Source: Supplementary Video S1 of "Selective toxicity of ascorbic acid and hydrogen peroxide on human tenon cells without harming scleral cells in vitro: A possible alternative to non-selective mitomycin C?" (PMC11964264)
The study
The authors take Tenon and scleral tissue from patients having glaucoma filtration surgery (trabeculectomy), culture primary fibroblasts from it, and film how the cells respond to mitomycin C (MMC, a drug used in this surgery to limit scarring), ascorbic acid and hydrogen peroxide.

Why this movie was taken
Some Tenon tissue was removed before MMC was applied in the operation and some after. Pieces were cultured as explants and filmed in phase contrast; there is no fluorescent marker. Left panel: without MMC ("wo MMC"). Middle and right panels: tissue exposed to MMC during surgery ("+ MMC"); the black area in the middle panel is labelled Tenon tissue. The caption gives 0.02% MMC for 3 minutes, but the text gives 0.04%. Filmed between days 6 and 7 of culture; no clock is printed and the frame interval for this movie is not stated. Scale bar 1000 µm.

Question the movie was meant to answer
How do the Tenon cells behave in culture, in number, movement and division, and does this differ between tissue with and without MMC exposure during surgery?

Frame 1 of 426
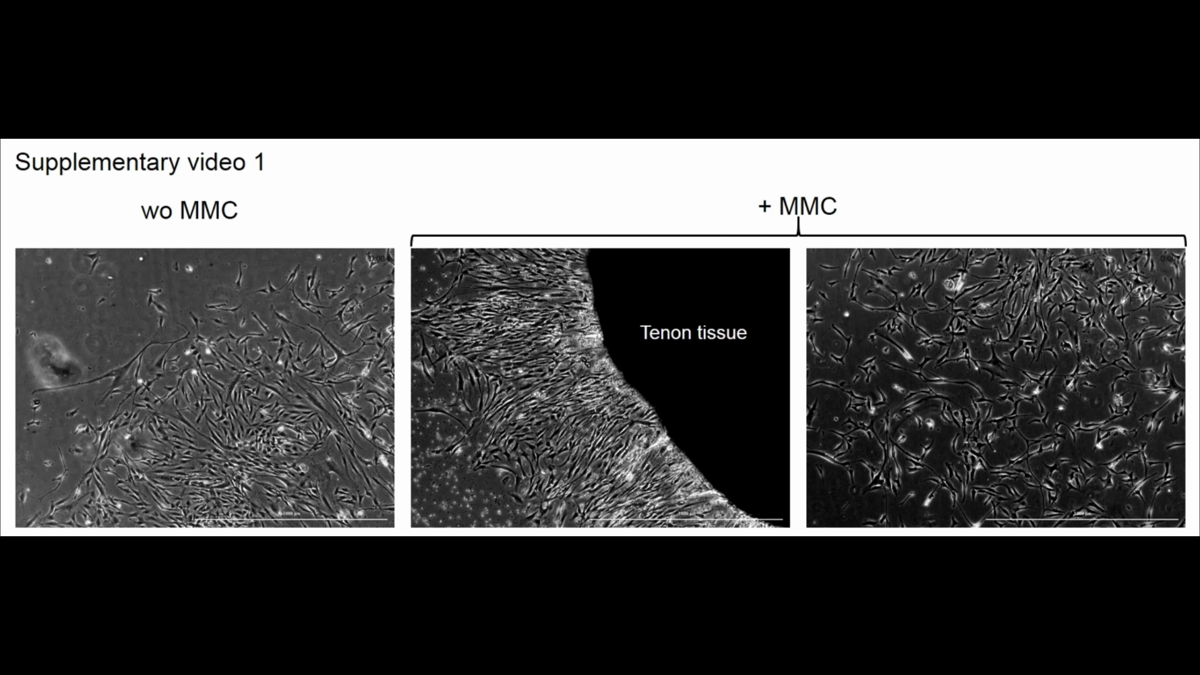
Tenon's capsule is the connective tissue over the sclera, and its fibroblasts are largely quiescent until injury prompts them to migrate, divide and lay down collagen. After trabeculectomy that response can scar the drainage route shut. An explant re-creates part of it: fibroblasts leave the cut tissue, grip the dish through integrin adhesions and crawl outward by actin protrusion and myosin contraction. Mitomycin C, once reduced inside cells, crosslinks DNA and so blocks replication. Crawling is not its direct target, but in cultured Tenon fibroblasts even low doses for 48 hours caused senescence and slowed TGF-β1-driven wound closure (PMC7310836). The movie therefore asks whether tissue exposed briefly during surgery still yields moving, dividing cells.

By day 6, outgrowth is well established in all three fields, so MMC exposure did not prevent it. Beside the exposed Tenon tissue, spindle-shaped fibroblasts are packed and aligned, pointing away from the explant, probably guided by crowding and contact with neighbours. At the front they thin out, and single cells extend long processes over bare substrate. The unexposed cells form a dense, swirling sheet with scattered cells beyond its margin, while the other exposed field is a looser network. Its distance from tissue is unknown, so lower density cannot be credited to MMC. Bright, rounded cells could be dividing, dying or loosely attached; only their later fate can tell.

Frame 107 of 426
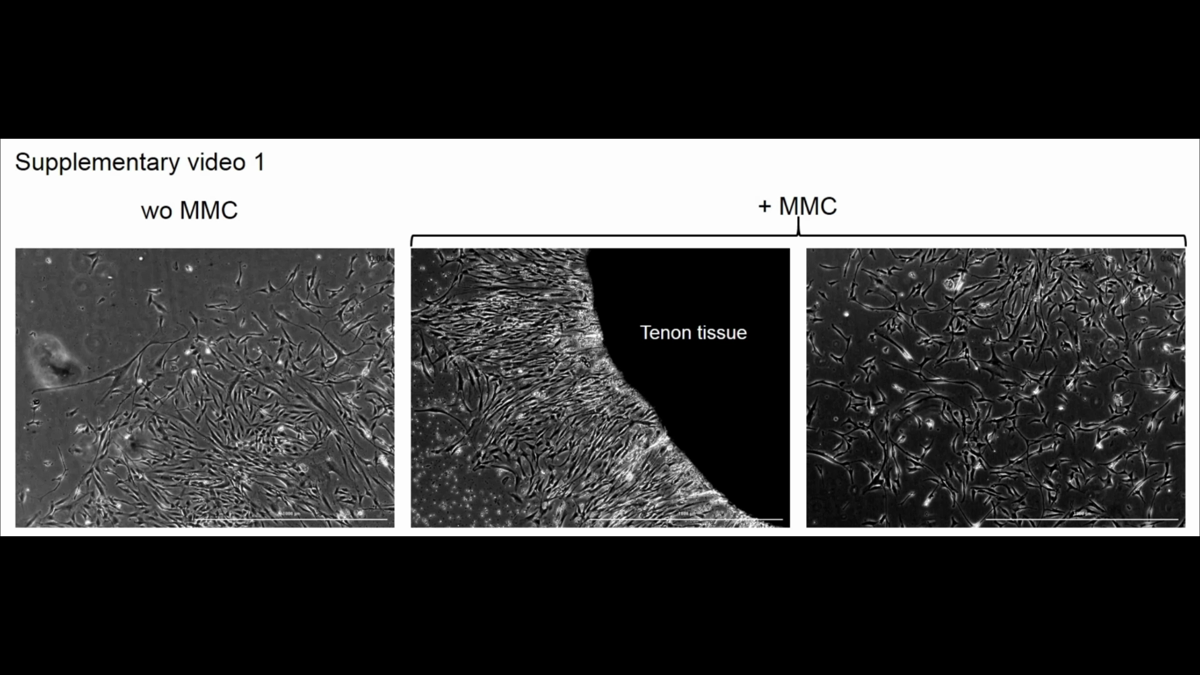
The fibroblasts do nothing in this interval, because the video is holding its opening image: every spindle, process and rounded cell in all three fields stays exactly as it was, with none of the flicker or small shifts that even resting cells would show.

This is therefore not arrest by MMC; the unexposed cells are equally frozen. Cultured fibroblasts typically crawl at around ten to a few tens of micrometres per hour and constantly extend and retract protrusions, so live cells at the sparse front could not have kept the same outlines through real culture time. The interval gives no evidence on migration, division or death in either condition, and the fate of the rounded cells remains open.

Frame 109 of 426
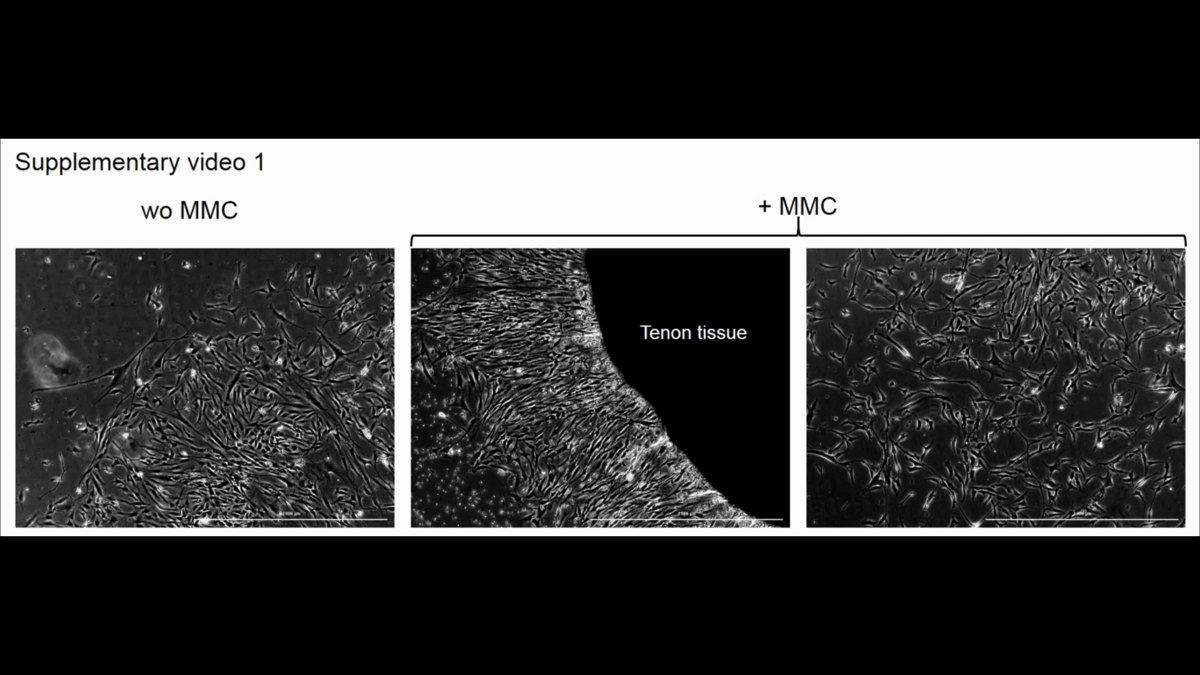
The fibroblasts are now visibly remodelling in all three fields as recorded culture time begins. Beyond the unexposed sheet's margin, in a small group of cells, the uppermost spindle has shortened into a compact, brighter form and the cell beneath it has curled up, while the dark cell beside them stays elongated. Such shortening probably reflects adhesion release and actomyosin contraction, either as part of crawling or as rounding before division. No daughters have appeared, so neither outcome can be claimed.

Within the sheet, a bright rounded cell has become broader and more irregular, and another bright cell has appeared among flat neighbours. Division, blebbing and detachment all remain possible. The large marginal cell keeps its long process, and the sheet edge has hardly moved, so turnover of cell shape is outpacing net advance. The exposed fields keep their overall arrangement while individual cells shift, and the overall darkening is an imaging change, so this short step cannot support an MMC comparison.

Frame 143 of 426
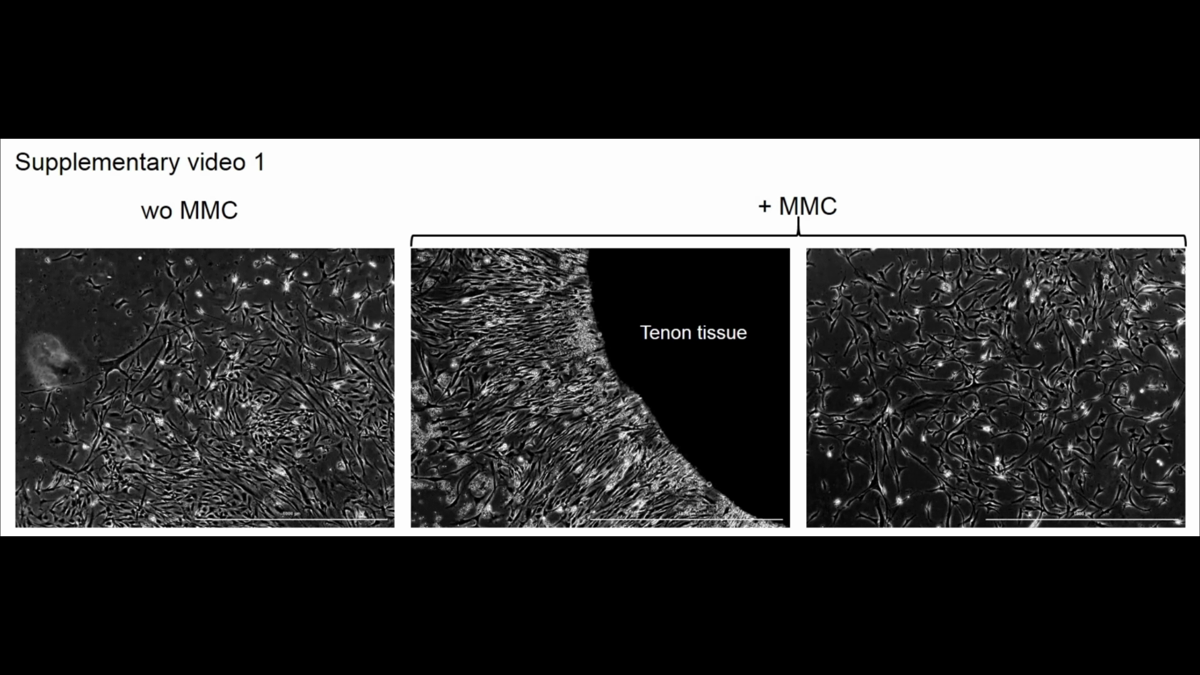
Fibroblasts from the MMC-exposed tissue are now both colonising new ground and dividing. Beside the explant, the aligned stream pushes outward and fills most of the bare pocket at its front, first with a few long cells crossing it, then with packed spindles behind them. One of these pioneers shortens, rounds into a ring, becomes a bright doublet and respreads, all within about eight images; this is mitosis at the front. As cells enter, the fine specks scattered there gather into granular patches against and between them; the cells are probably sweeping debris together by traction, perhaps engulfing some, though very flat, granular cells could look similar.

In the other exposed field, which becomes more crowded, rounded cells elongate, cleave and respread as two separate cells, clearest where substrate is bare. Some cells therefore escaped effective crosslinking, perhaps deep in the tissue, or their descendants did.

Unexposed cells divide in the same way, one beneath the large marginal cell and another beyond the sheet, and they spread past their margin while the large cell's long process thins and partly withdraws. Both conditions are growing by division as well as migration, but unmatched fields prevent a comparison of rates.

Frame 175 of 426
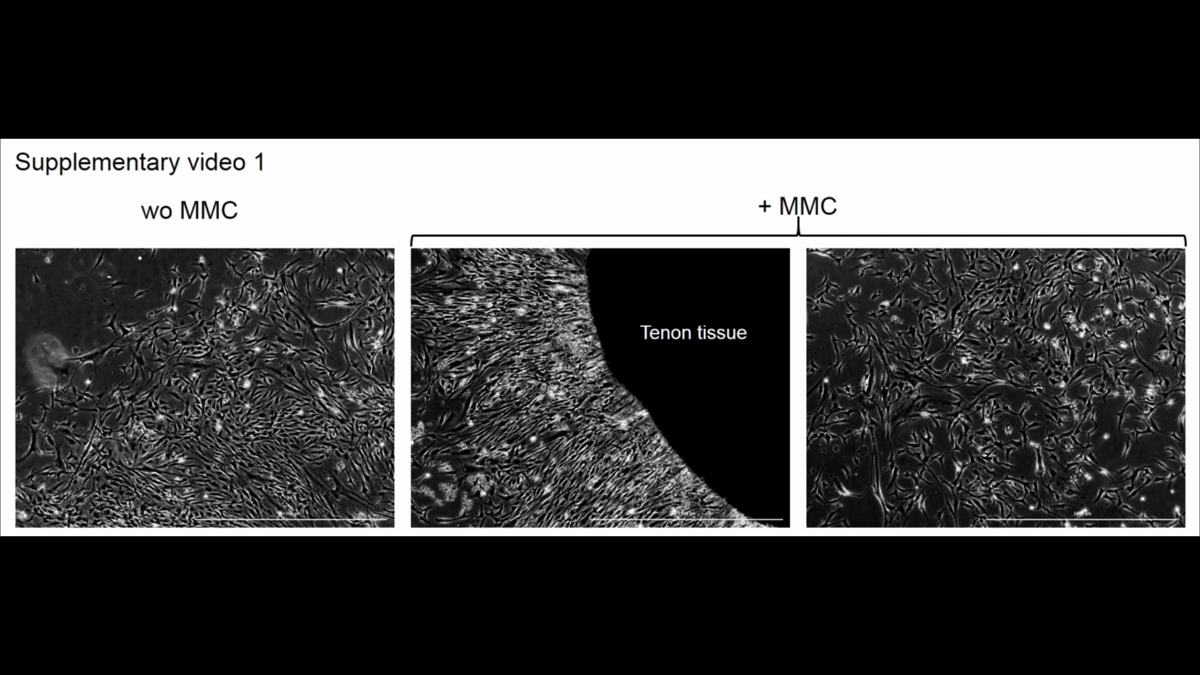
The fibroblasts keep moving, packing and dividing in both conditions. In the unexposed culture, two rounded cells near and beyond the margin each cleave into a pair that flattens and separates, and bright, rounded cells stay about as common as before while the sheet fills its gaps. Mitosis thus explains at least part of the rounding. Locally, the large marginal cell reverses its earlier withdrawal and sends a process toward the hazy round body beyond the margin. It may be pulling on this body, but contact cannot be proven.

Beside the exposed tissue, spindle cells replace the granular patches in the middle of the front, while those farther along persist. This fits material being swept away by crawling cells, or flat, granular cells moving off. A gap also opens between diverging streams, so colonisation is not uniform. Within the aligned stream, one rounded cell gives way to two bright bodies that move apart, probably daughters.

The other exposed field crowds on one side and keeps bare spaces elsewhere; a rounded cell there elongates and respreads as two. Division and motility therefore both continue after MMC, though whether division is slowed remains undecided.

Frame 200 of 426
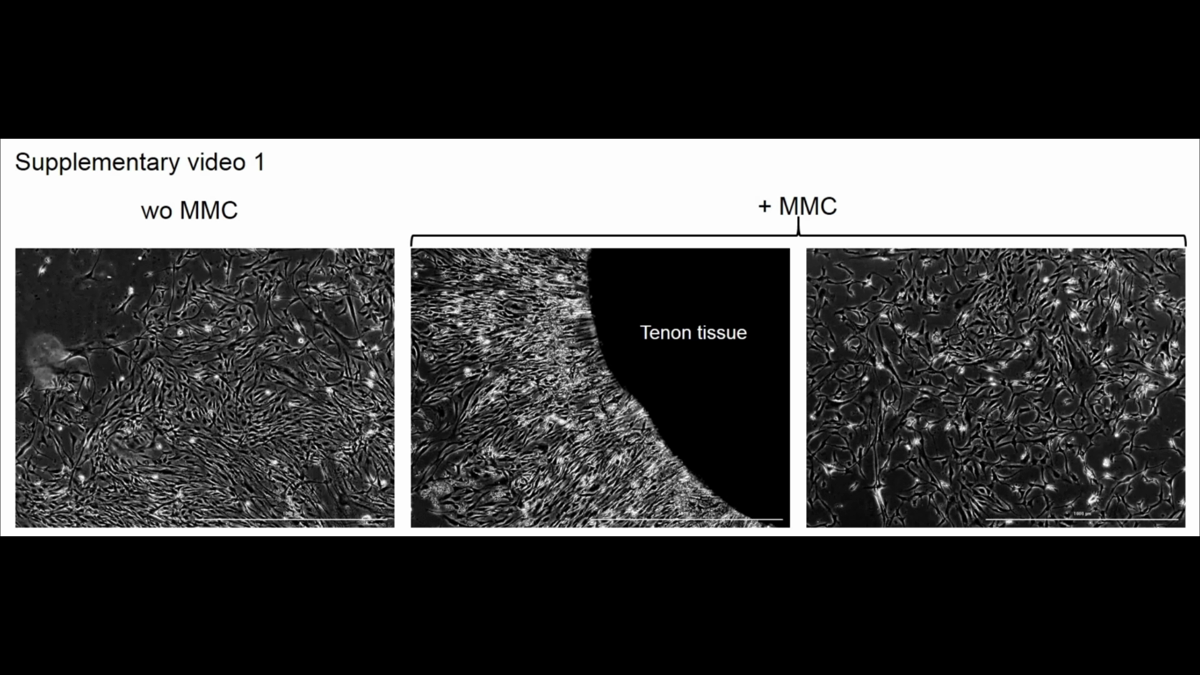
The fibroblasts from exposed tissue are closing the gap that had opened between their diverging streams. Long, dark spindles enter and bridge it, leaving smaller bare spaces where the two alignments meet. Crowding and contact guidance probably hold each stream together while cells at the seam crawl into free substrate. More granular patches disappear as spindles move in, leaving mainly one at the outer front; this strengthens the link with cell traffic, but sweeping, uptake and departure of flat cells remain possible. Near the explant, overlapping outlines suggest cells are piling into layers.

In the unexposed sheet, the fibroblasts fill gaps toward the lower margin. The marginal cell's long process overlies the hazy body for most of the interval; then the process is less distinct while the cell's broad curved edge reaches the body's rim, so the whole cell is advancing rather than merely probing.

The other exposed field redistributes: bright, rounded cells are less concentrated on one side, while a bare area persists or widens near a corner. One rounded cell swells into a doublet and flattens as two, so division continues here. Another, near the bare corner, becomes a bright, spiky ring and stays so far longer than a mitosis lasts in this movie; arrest, loosening or dying are likelier.

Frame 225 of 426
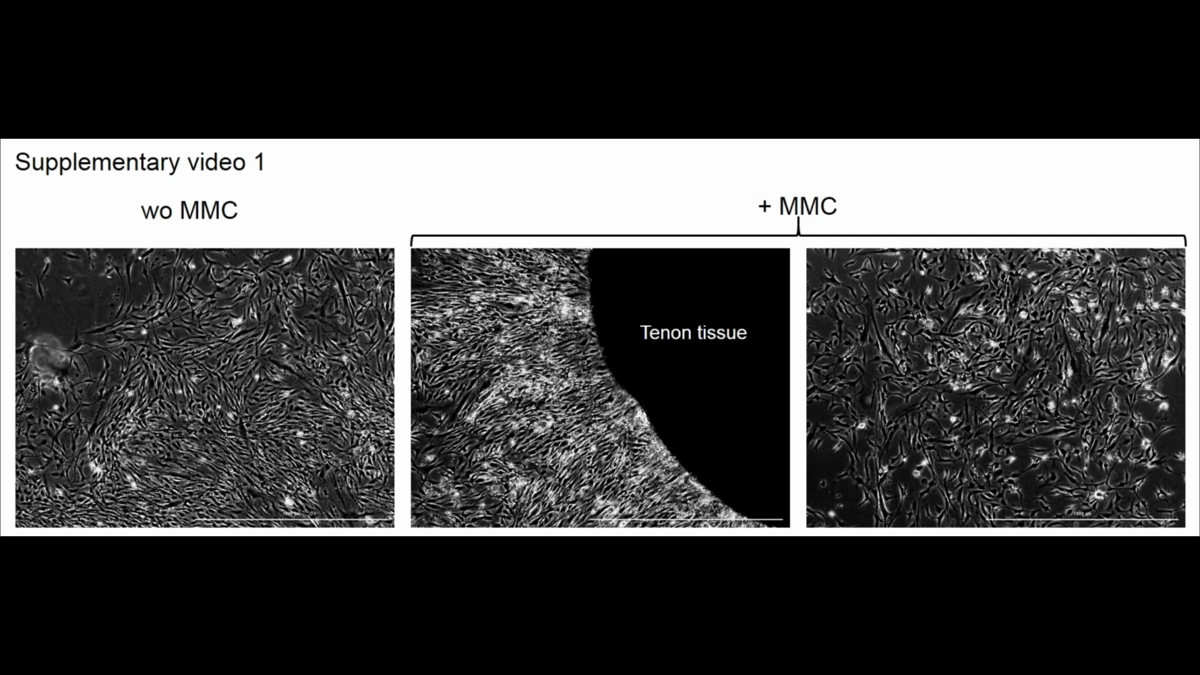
The fibroblasts from exposed tissue have almost finished closing their outer front. Spindles cover most of the remaining seam, and the last conspicuous granular patch shrinks early in the interval and then breaks up as cells move through. Its loss strengthens the link with cell traffic, but still cannot separate sweeping, uptake and departure of flat cells. Nearby, a curled, bright cluster loosens into spindles aligned with the surrounding stream. Neighbour contact and crowding probably impose this local order, since elongated cells pack more easily side by side. A bright bundle still marks where the two streams meet.

The unexposed sheet also becomes more continuous and aligned, and within it a ring-shaped rounded cell elongates, cleaves and sinks back among its neighbours. A broad, curved cell edge sweeps across the hazy body, so fibroblasts now appear to be crawling over it, while others close in beneath.

In the other exposed field, cells enter part of the bare corner, so its earlier widening was not lasting loss, and a rounded cell splits into two bodies that separate. The spiky, ring-shaped cell beside the corner stays raised throughout without dividing, many times longer than dividing neighbours need, so it is more likely arrested, loosely attached or dying. Exposed cells clearly migrate and divide, but not every one.

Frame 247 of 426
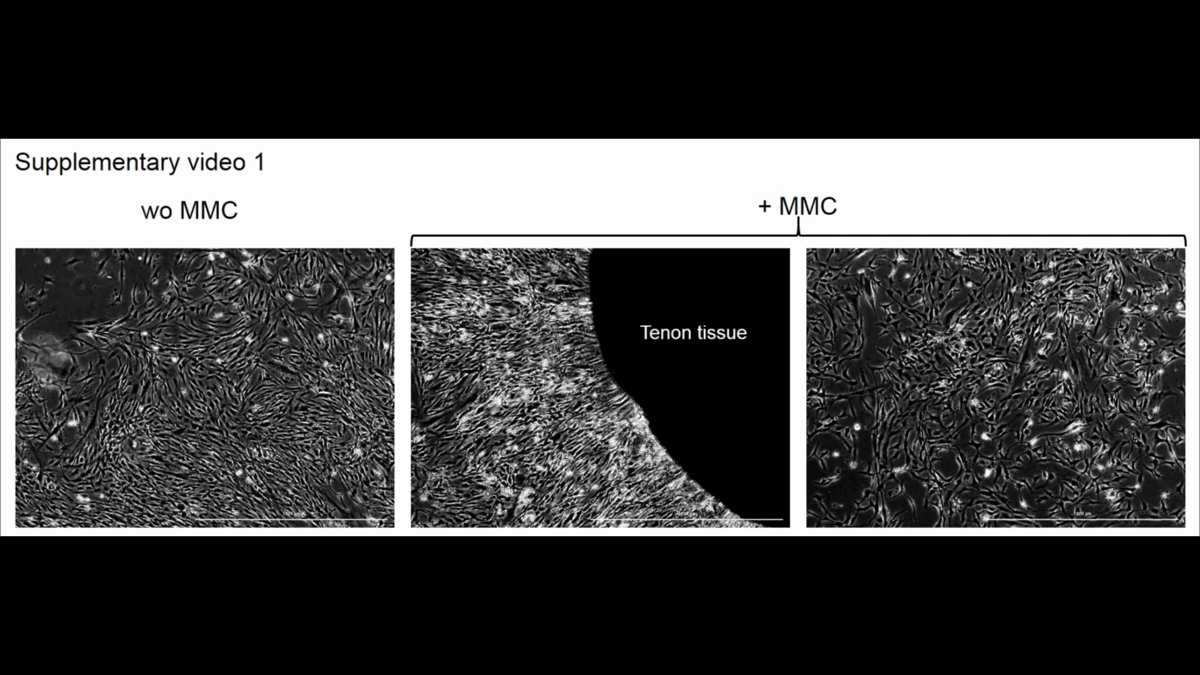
Behind the now-closed front, the fibroblasts from exposed tissue are shifting from colonising bare substrate to reorganising a crowded layer. Spindles keep sliding along the seam, small gaps nearer the explant close, and the bright bundle between the streams becomes less distinct as cells on either side merge. Steric crowding and contact guidance would do this without a new signal. Elsewhere, a bright cluster persists among flat neighbours, probably cells piled up rather than rounded for division.

In the unexposed sheet, bright, compact cells appear at scattered sites at a steady frequency, and one elongates and respreads as dividing cells here do, so crowding has not yet stopped proliferation. Over the hazy body, the curved cell edge reaches the far side. Part of the area beyond the margin stays bare.

The other exposed field packs more tightly in its upper part, while gaps remain or reopen lower down and toward one side. At the edge of one gap, a ring-shaped cell elongates, cleaves and spreads as two. Local division together with uneven migration can explain this patchy filling; it does not require MMC-induced loss.

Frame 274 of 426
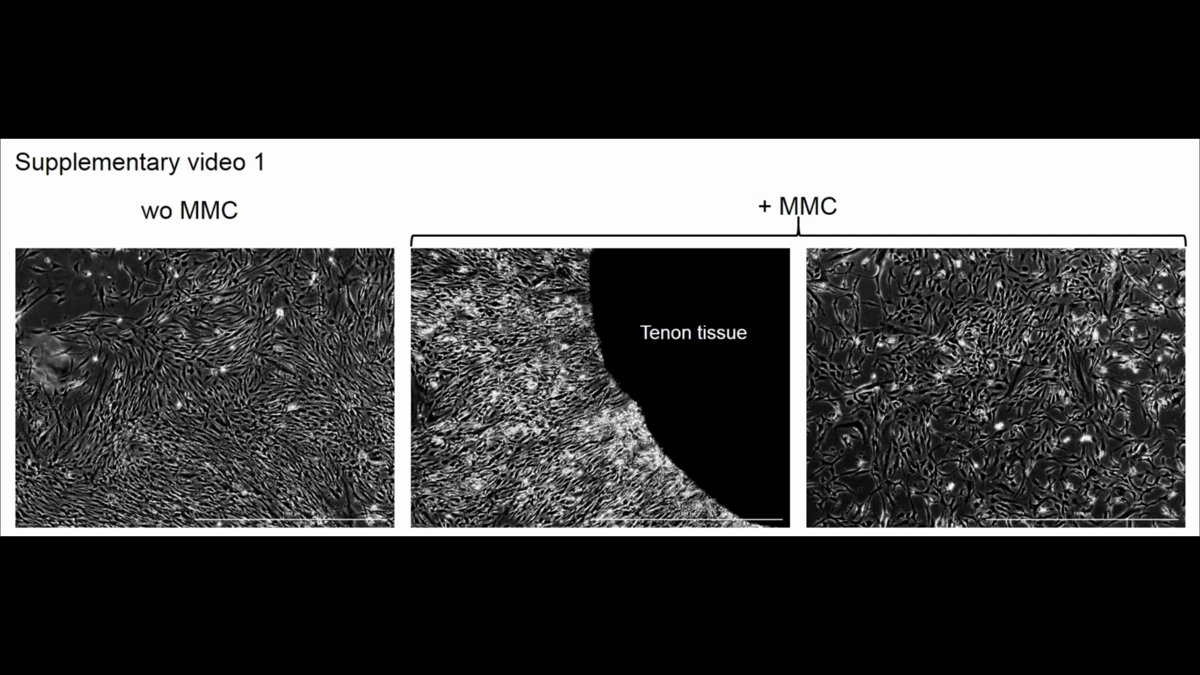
The fibroblasts beside the exposed explant are now crowding at their source as well as closing the front. A dense, bright patch along the tissue edge enlarges, keeping a fairly sharp boundary with the neighbouring aligned stream. Cells still leaving the tissue, blocked by the packed layer ahead, would probably pile up like this; local division or backward movement could contribute, and overlapping cells also brighten in phase contrast. Farther out, the bundle of long, dark spindles at the seam persists, then shortens and breaks up as neighbours move in, and several bright clusters loosen into the layer. Here, compaction and rearrangement have largely replaced advance.

In the unexposed sheet, alignment spreads further and bright, compact cells become somewhat fewer, the first hint that crowding may be slowing division. Bare substrate remains beyond the margin.

The other exposed field packs centrally while bare spaces persist around it, and rounded cells keep changing sites. This uneven packing fits continued migration plus the division already followed here; in the crowded centre, individual daughters are soon lost among neighbours.

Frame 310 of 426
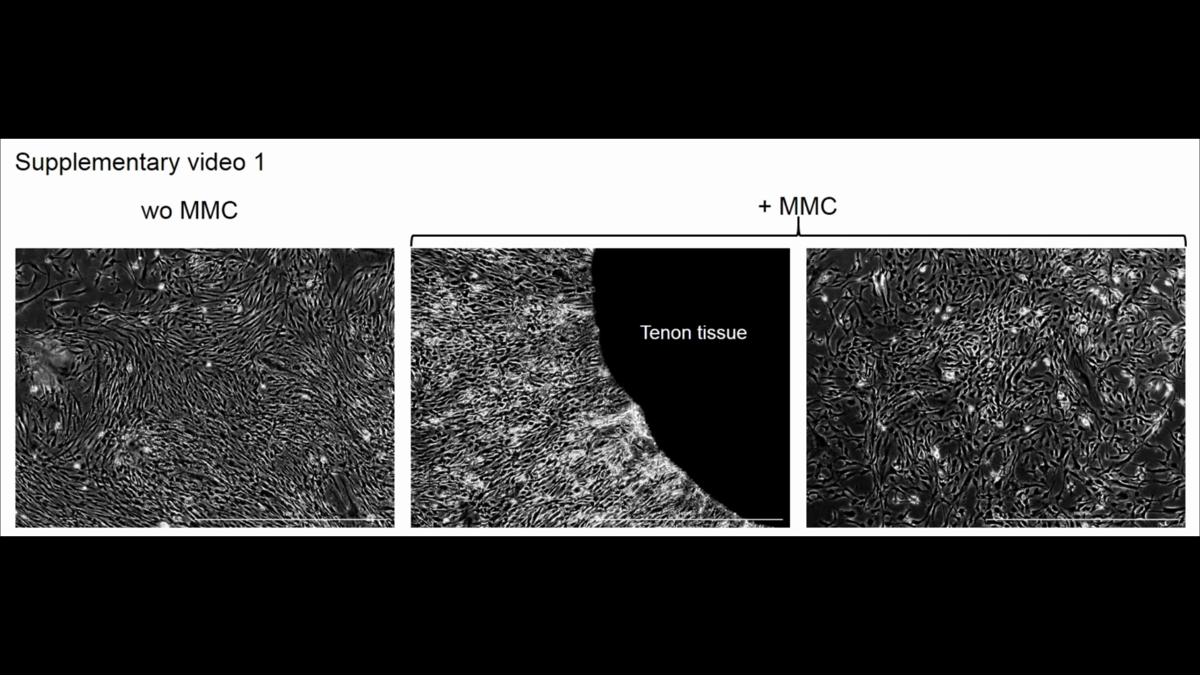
The fibroblasts in the exposed field away from the explant are now filling in their network. Cells occupy many of the bare spaces around the packed centre, especially below it, while the centre itself stays dense. Redistribution alone therefore explains this poorly; the field is gaining cells, at least partly by the division already followed there, with immigration possible. Rounded cells keep changing sites, and a close bright pair late on resembles new daughters. A bundle of long, dark spindles holds its orientation among moving neighbours, probably stabilised by mutual alignment and adhesion.

Beside the explant, the dense patch loses its continuity: small dark windows, with spindles visible inside, open against the tissue edge between bright ridges of piled cells. Contractile cells probably draw together and leave a thinner layer exposed. Farther out, the layer becomes more even but begins to lose its common direction, as shorter, crossing cells replace parallel spindles.

The unexposed sheet becomes still better aligned and its cells encroach further beyond the margin. Near the hazy body one ring-shaped cell cleaves and its daughters join their neighbours, so division continues, while a small gap in a far corner shows that even a crowded sheet keeps rearranging.

